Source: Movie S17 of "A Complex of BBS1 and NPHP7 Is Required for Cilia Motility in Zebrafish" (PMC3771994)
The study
The authors inject morpholinos into one-cell zebrafish embryos to knock down bbs1, nphp7.2 or both, and examine the embryos' development and the cilia of the pronephric (embryonic kidney) tubule.

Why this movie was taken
It belongs to a set comparing control, single and combined knockdown embryos, all injected with the same total morpholino dose. This embryo received a low dose of bbs1 morpholino (0.2 mM) plus control morpholino (0.1 mM); single-knockdown embryos without pronephric cysts were chosen for filming. The view is the cloaca area of the pronephric tubule in a live embryo at about 55 hours post-fertilization. The line is Tg(βact:Arl13b-GFP), which labels cilia with GFP, shown here in greyscale. Embryos were treated with BDM to remove the interfering signal of blood flow and mounted in agarose. Single panel, confocal, 30 frames per second, replayed in real time; 60 frames, no printed clock. Scale bar 10 µm.

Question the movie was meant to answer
Do the cilia in this part of the tubule move after low-dose bbs1 knockdown, and if so, how?

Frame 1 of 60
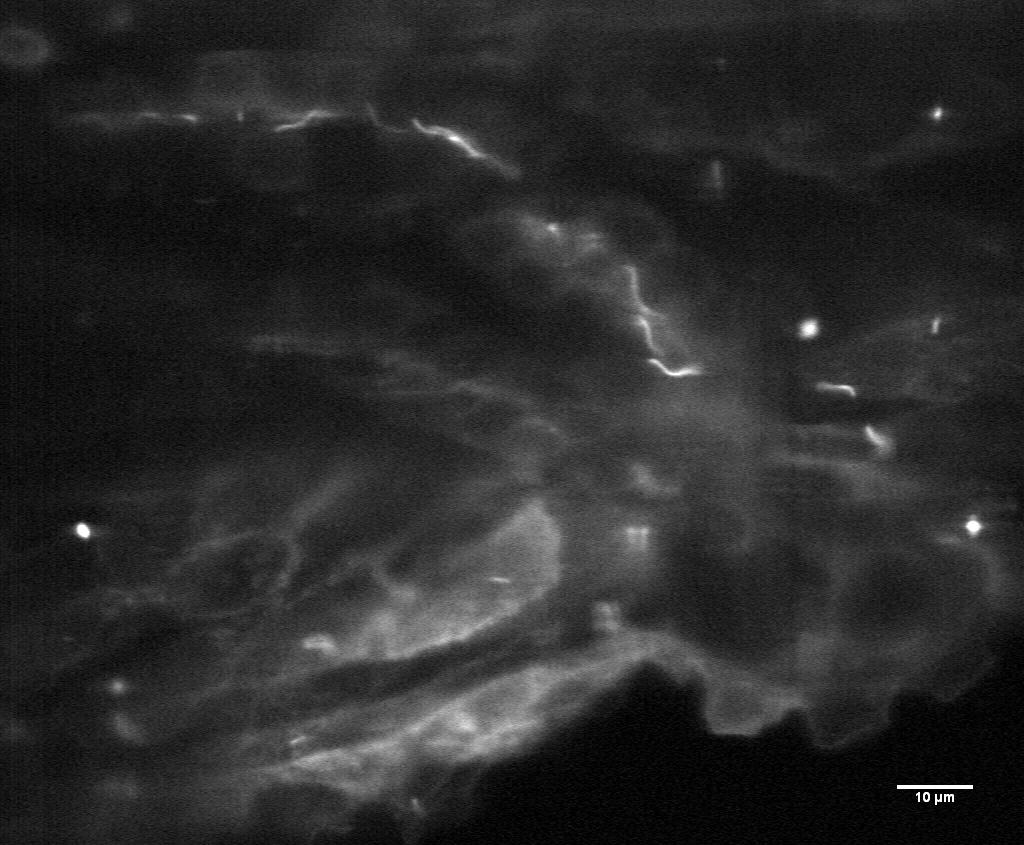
The distal pronephric tubule carries filtrate from the embryonic kidney down to the cloaca, and its epithelial cells project cilia into a narrow lumen. In normal embryos multiciliated cells with tufts of cilia are scattered among cells bearing a single cilium along the distal duct, but tufts are absent at the cloaca (PMC1781496), so the last cilia here are probably single. Axonemal dynein bends motile cilia in waves, which helps drive fluid toward the exit; when they fail, fluid can back up and the tubule swells into cysts. Bbs1 belongs to the BBSome, a coat complex that moves membrane proteins in and out of cilia, so partial knockdown might spare the axoneme yet alter ciliary length or beating. The movie tests whether motility survives.

Arl13b-GFP marks the ciliary membrane, and here it shows that the cells still build cilia: they lie end to end along the tubule as it curves ventrally toward the cloaca. The lumen, judged from this single thin file, does not look widely dilated, fitting an embryo chosen for lacking cysts. The last cilium before the opening, roughly 7 µm long in this plane, holds an S-shaped bend, and its far end is smeared. That suggests a beating shaft with a fast-moving tip, but a static curve leaving focus would look similar. Short cilia outside the file probably belong to other tissues, and weaker reporter signal outlines surrounding cells.

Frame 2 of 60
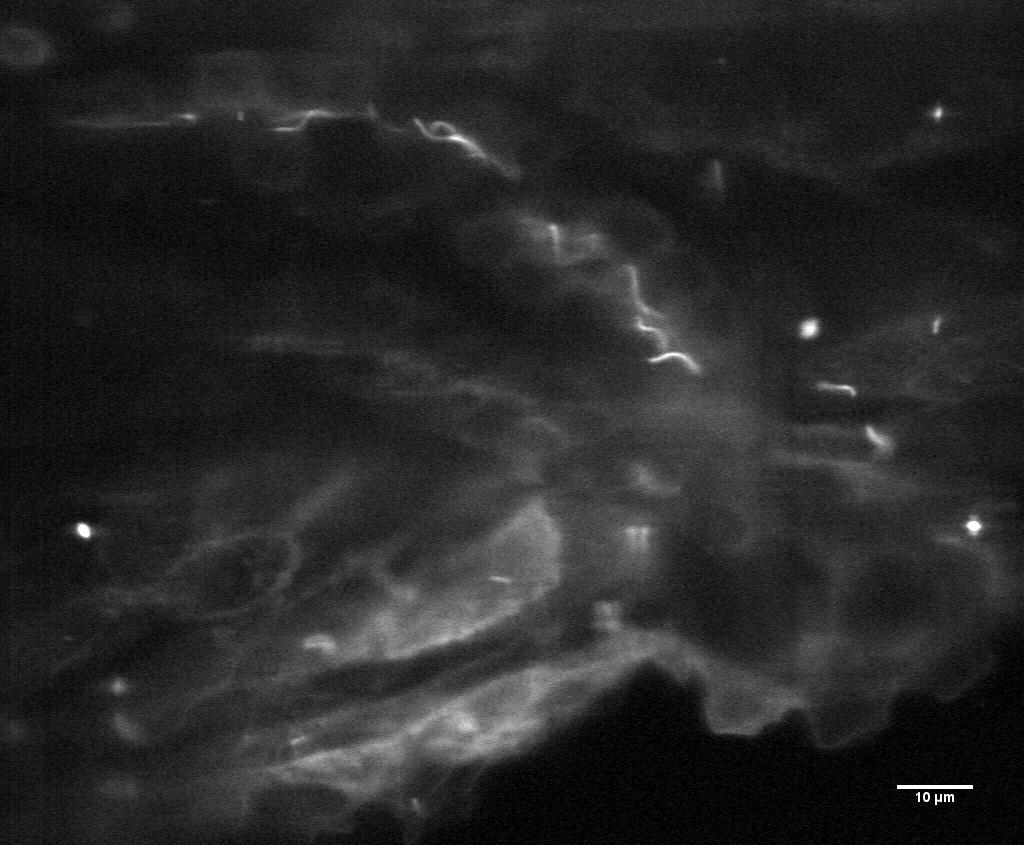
The tubule cilia are beating, so low-dose bbs1 knockdown has not abolished motility in this embryo. Within one frame interval, about 33 ms, the last cilium before the opening turns its mid-shaft trough into an arch, displacing the shaft by about 2.5 µm while its upstream end, probably the base, stays anchored. This rules out the static curve left open earlier.

The next cilium upstream also changes from a fairly straight shaft to a stepped bend, and others farther up the file reshape. Short cilia outside the tubule and the surrounding tissue hold still, so neither embryo drift nor tissue movement explains it. Flow from neighbours could push a passive cilium, but a reversed bend on a fixed base fits dynein sliding microtubule doublets on alternate sides of the axoneme better. Two frames cannot give beat frequency: this reversal could be half a cycle or more than one full beat plus a half.

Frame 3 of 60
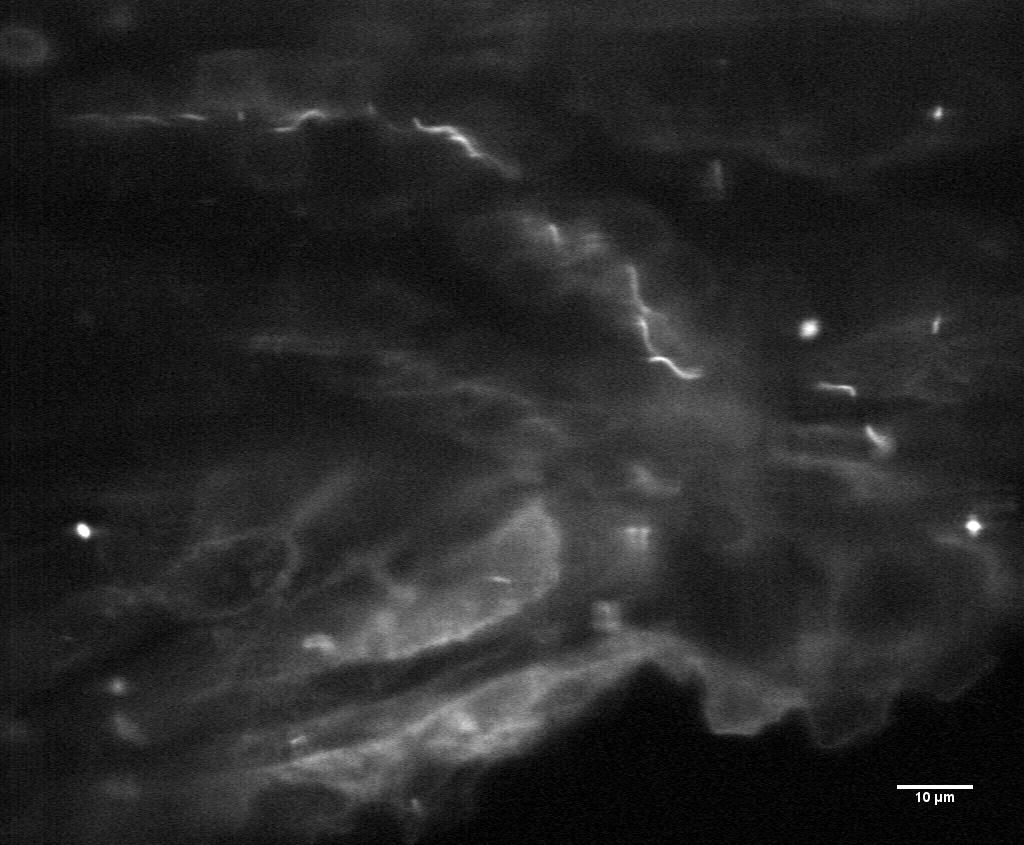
The last cilium before the opening carries a travelling bend along its shaft rather than swinging as a stiff rod. Its base is still anchored, but the single mid-shaft arch has given way to an arch near the base and a trough farther out, with a smeared, upturned tip. The S-shape resembles the first frame's, so the shaft is cycling between opposite bends, as expected if dyneins are activated on alternate sides of the axoneme.

Arch and trough sit about half a wavelength apart, so one wave roughly spans the shaft. If bends start at the base, as is usual in motile cilia, this step is about two-thirds of a cycle, giving roughly 20 Hz, close to the 17 Hz average of normal zebrafish central canal cilia (PMC9270974). A slower tip-to-base wave or extra unseen cycles would fit too.

The next cilium upstream has swung from its stepped bend to a nearly straight shaft, so the activity is shared, though synchrony cannot yet be judged.

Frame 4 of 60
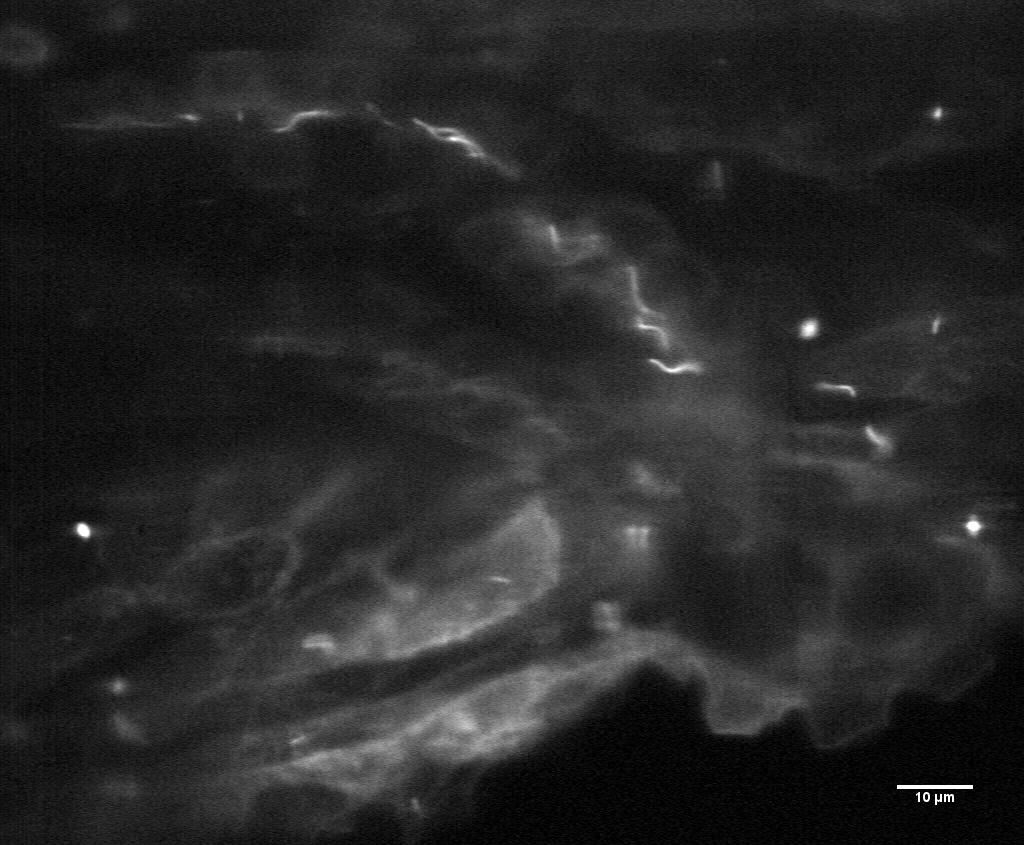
The last cilium keeps cycling on its fixed base, which supports sustained beating over an isolated flick. Its near-base arch and outer trough have become a mid-shaft trough with a blurred, gently arched outer end, so the mid-shaft trough of the first frame is back after three intervals, about 100 ms. One cycle in that time would mean about 10 Hz with bends seeming to run toward the base; two would mean about 20 Hz with bends running toward the tip. The second fits base-initiated waves, but 30 frames per second cannot separate them.

The next cilium upstream has turned from nearly straight to hooked, a sharp bend more consistent with its own dynein activity than with being dragged by flow. Its rhythm relative to its neighbour is not yet clear. Farther up, strands that lay together now separate, so at least two cilia probably overlap in the lumen there, from one multiciliated cell or from neighbouring cells, although motion blur could double a single shaft.

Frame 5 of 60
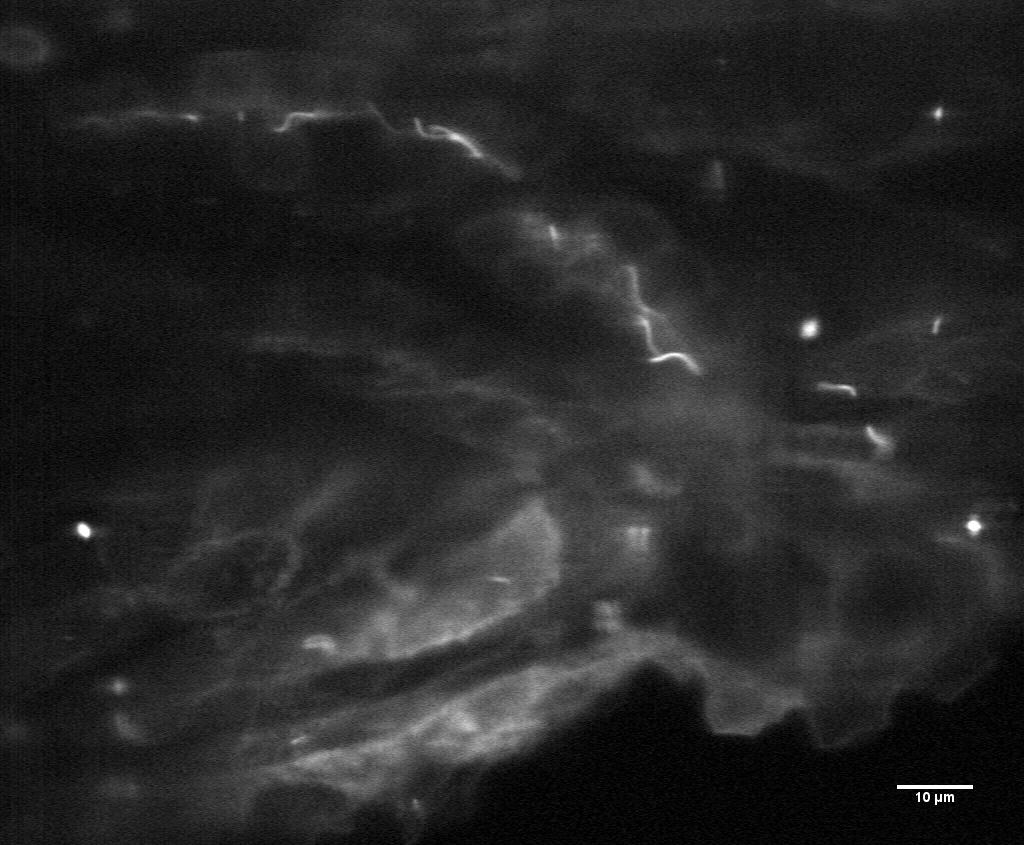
The last cilium repeats its stroke: the mid-shaft trough has flipped into an arch with a down-turned outer end while the base stays anchored, much the same reversal it made between the first two frames. Having the same step recur three intervals later strengthens the case for a regular, dynein-driven rhythm after low-dose bbs1 knockdown. About 10 Hz and about 20 Hz still fit, since both repeat every 100 ms.

The next cilium upstream has unfolded from its hook into a steeper, gently curved shaft that ends beside its neighbour's base. Its own upstream end barely moves, so it too probably pivots on an anchored base. The tip could brush the neighbour or simply overlap it in projection.

Farther up, the paired strands stay separate and now differ in shape, one sharply hooked at its upstream end, the other smoothly arched. That favours two cilia sharing the lumen over one shaft doubled by motion blur.

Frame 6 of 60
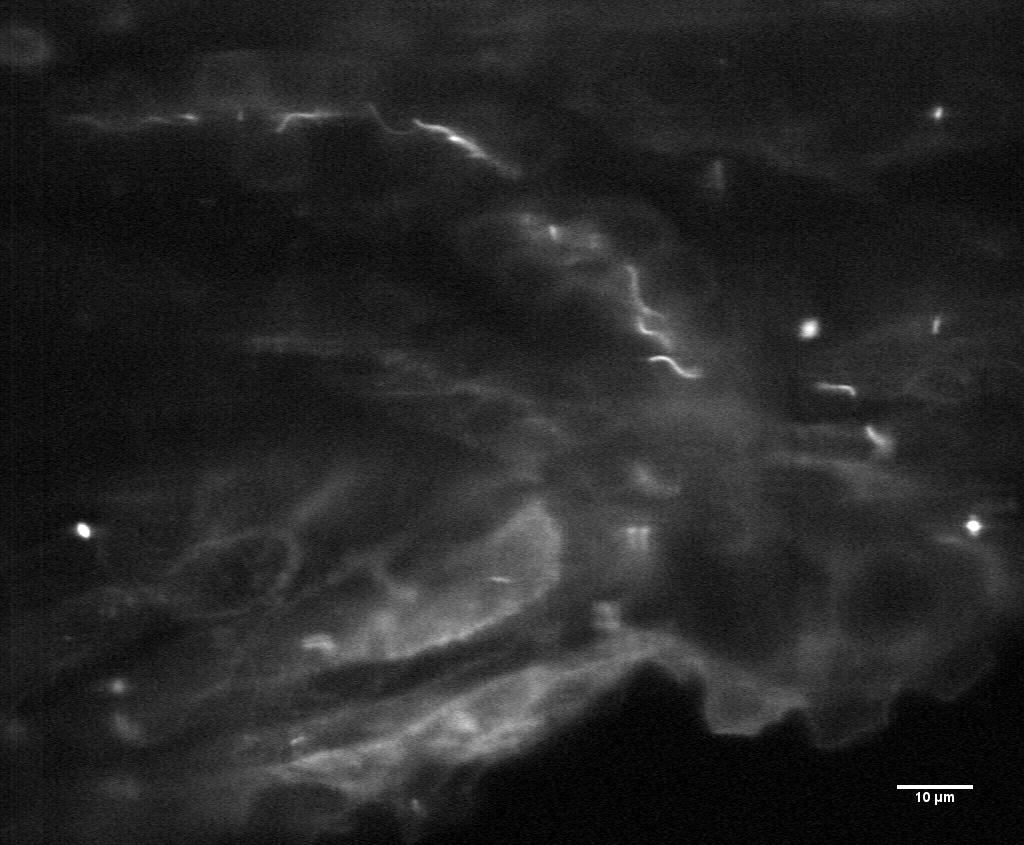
The last cilium completes a second run through the same three shapes: its arch has shifted toward the base and a trough has formed farther out, nearly the form it had three intervals ago. All three shapes have now recurred in order on an anchored base, so dynein activity is switching sides regularly after low-dose bbs1 knockdown. This still does not separate about 10 Hz from about 20 Hz.

The next cilium upstream has bent from a steep curve into a trough near its base and an arch farther out, opposite to its neighbour's bends. Its tip now lies clear of that neighbour's base, so the two are not stuck together. Three intervals ago it was nearly straight, so it does not share the last cilium's three-frame repeat. Each cilium probably keeps its own rhythm, with at most loose coupling through the fluid, although an out-of-plane stroke could also alter its projected shape.

Farther up, the hooked strand has straightened alongside its partner, so it is moving too.

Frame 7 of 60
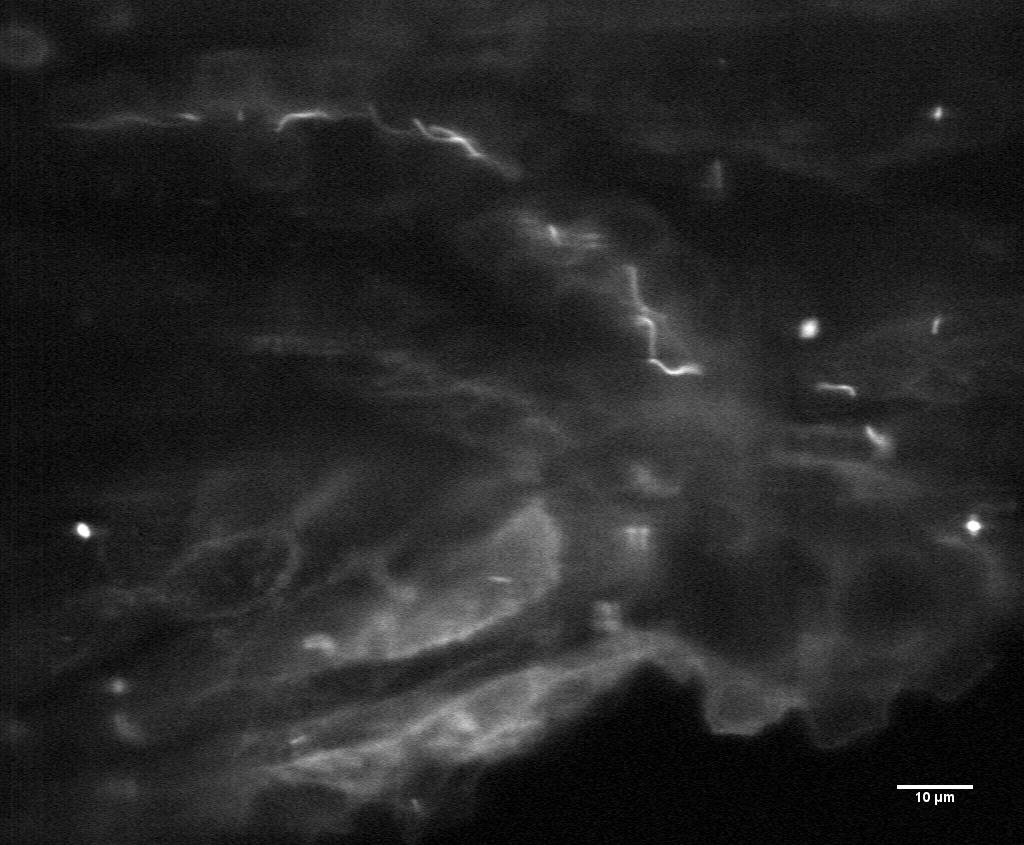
The last cilium starts a third pass through its sequence: the near-base arch and outer trough have become a mid-shaft trough with a smeared, gently arched outer end, the form seen three and six intervals ago. The base has held throughout, so after low-dose bbs1 knockdown the axoneme sustains a regular rhythm for at least 200 ms, though its true frequency stays ambiguous.

The next cilium upstream has snapped from its shallow S into a sharp near-base hook, its outer shaft running down to its neighbour's base. It was also hooked three intervals ago, but the shapes in between do not pair up: it was straight, then later troughed, at matching points. One recurrence is therefore a poor sign of a shared three-frame repeat, and a separate rhythm still fits better.

Farther up, the paired strands have parted again, leaving a gap before they rejoin, much as they did three intervals ago. They also parted in some of the frames between, so their rhythm cannot be fixed from so few frames.

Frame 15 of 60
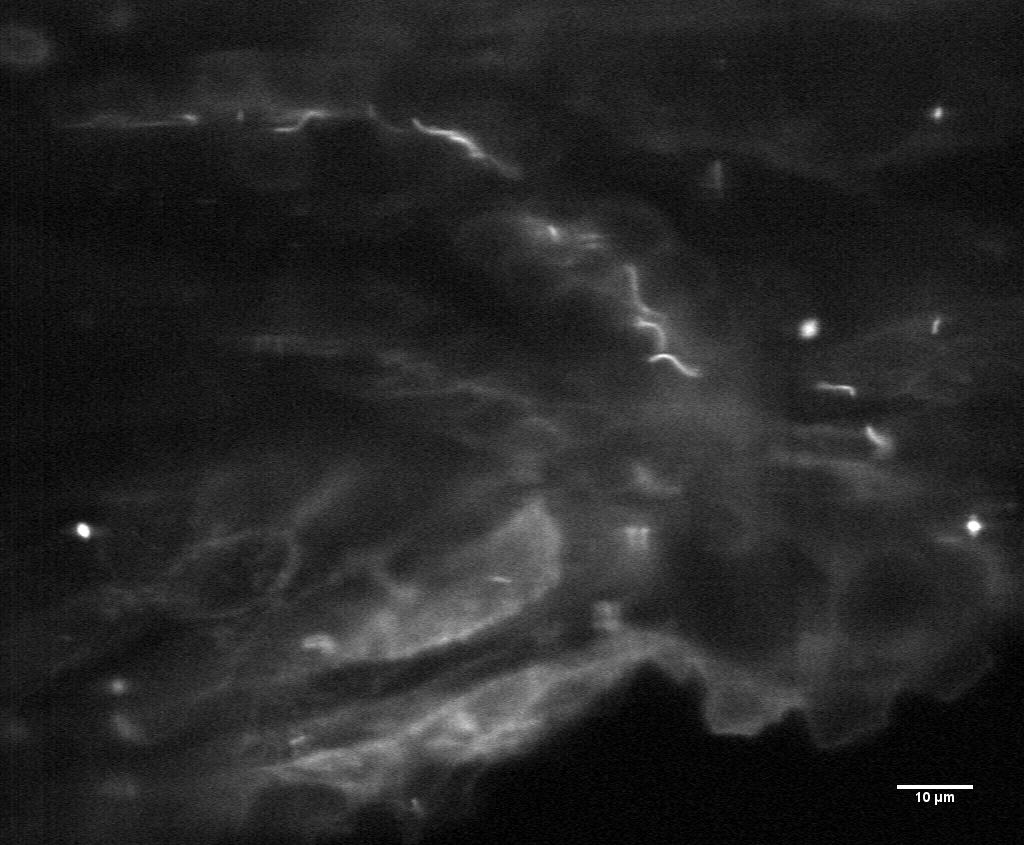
The tubule cilia have kept beating in place for almost half a second, so motility after low-dose bbs1 knockdown is sustained. The last cilium still runs through its three shapes in order and now shows its near-base arch and outer trough. Its base and visible length are unchanged, so its dyneins keep regular time, at about 10 or 20 Hz.

The next cilium upstream has lately been alternating, hooked in one frame and sagging into a trough in the next. That would fit about 15 Hz, although successive hooks differ in sharpness. The paired strands farther up part and close on a similar two-frame alternation. Another cilium beyond them seems to change shape only gradually, returning to nearly its first form in about half a second. It could be beating slowly, or so close to a whole number of beats per frame that it looks slow. These cilia probably run on their own rhythms, as expected if each axoneme times its own dyneins and coupling through the fluid is weak. With blood flow suppressed by BDM, vascular pulsation is unlikely to be driving them.

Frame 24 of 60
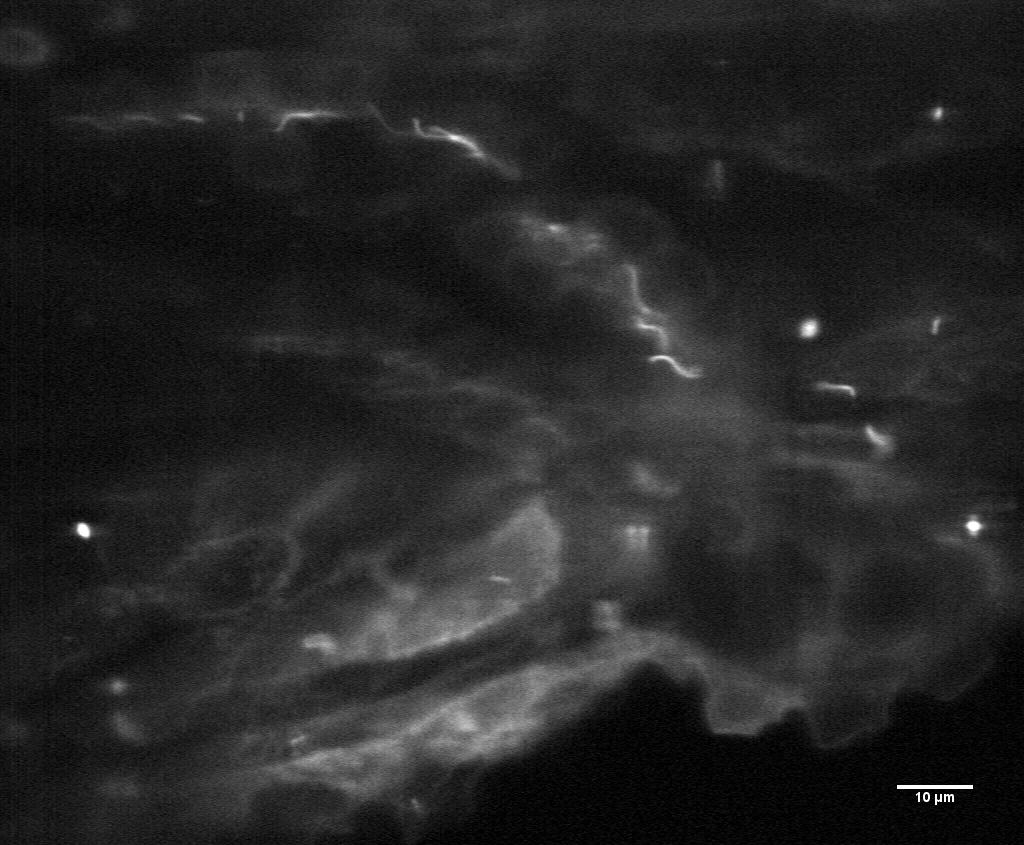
Over another 0.3 s the tubule cilia beat on without visible fatigue, so the dyneins are still powered and switching sides after low-dose bbs1 knockdown. The last cilium again shows its near-base arch and outer trough, but both bends sit slightly closer to the base and the tip now turns up. If waves run base to tip, as is usual, it lags exact 20 Hz a little; a small change in beat shape would look similar.

The next cilium upstream still alternates between hook and trough, yet it is hooked at both ends of an odd number of frames. Its phase has therefore slipped, so a fixed 15 Hz rhythm no longer fits. The paired strands stay parted over the last two frames and regain an earlier hooked form after three, so the two-frame alternation I gave them was not lasting. These rhythms probably drift independently. Bases, visible lengths and surrounding tissue are unchanged, with no sign of lumen swelling.

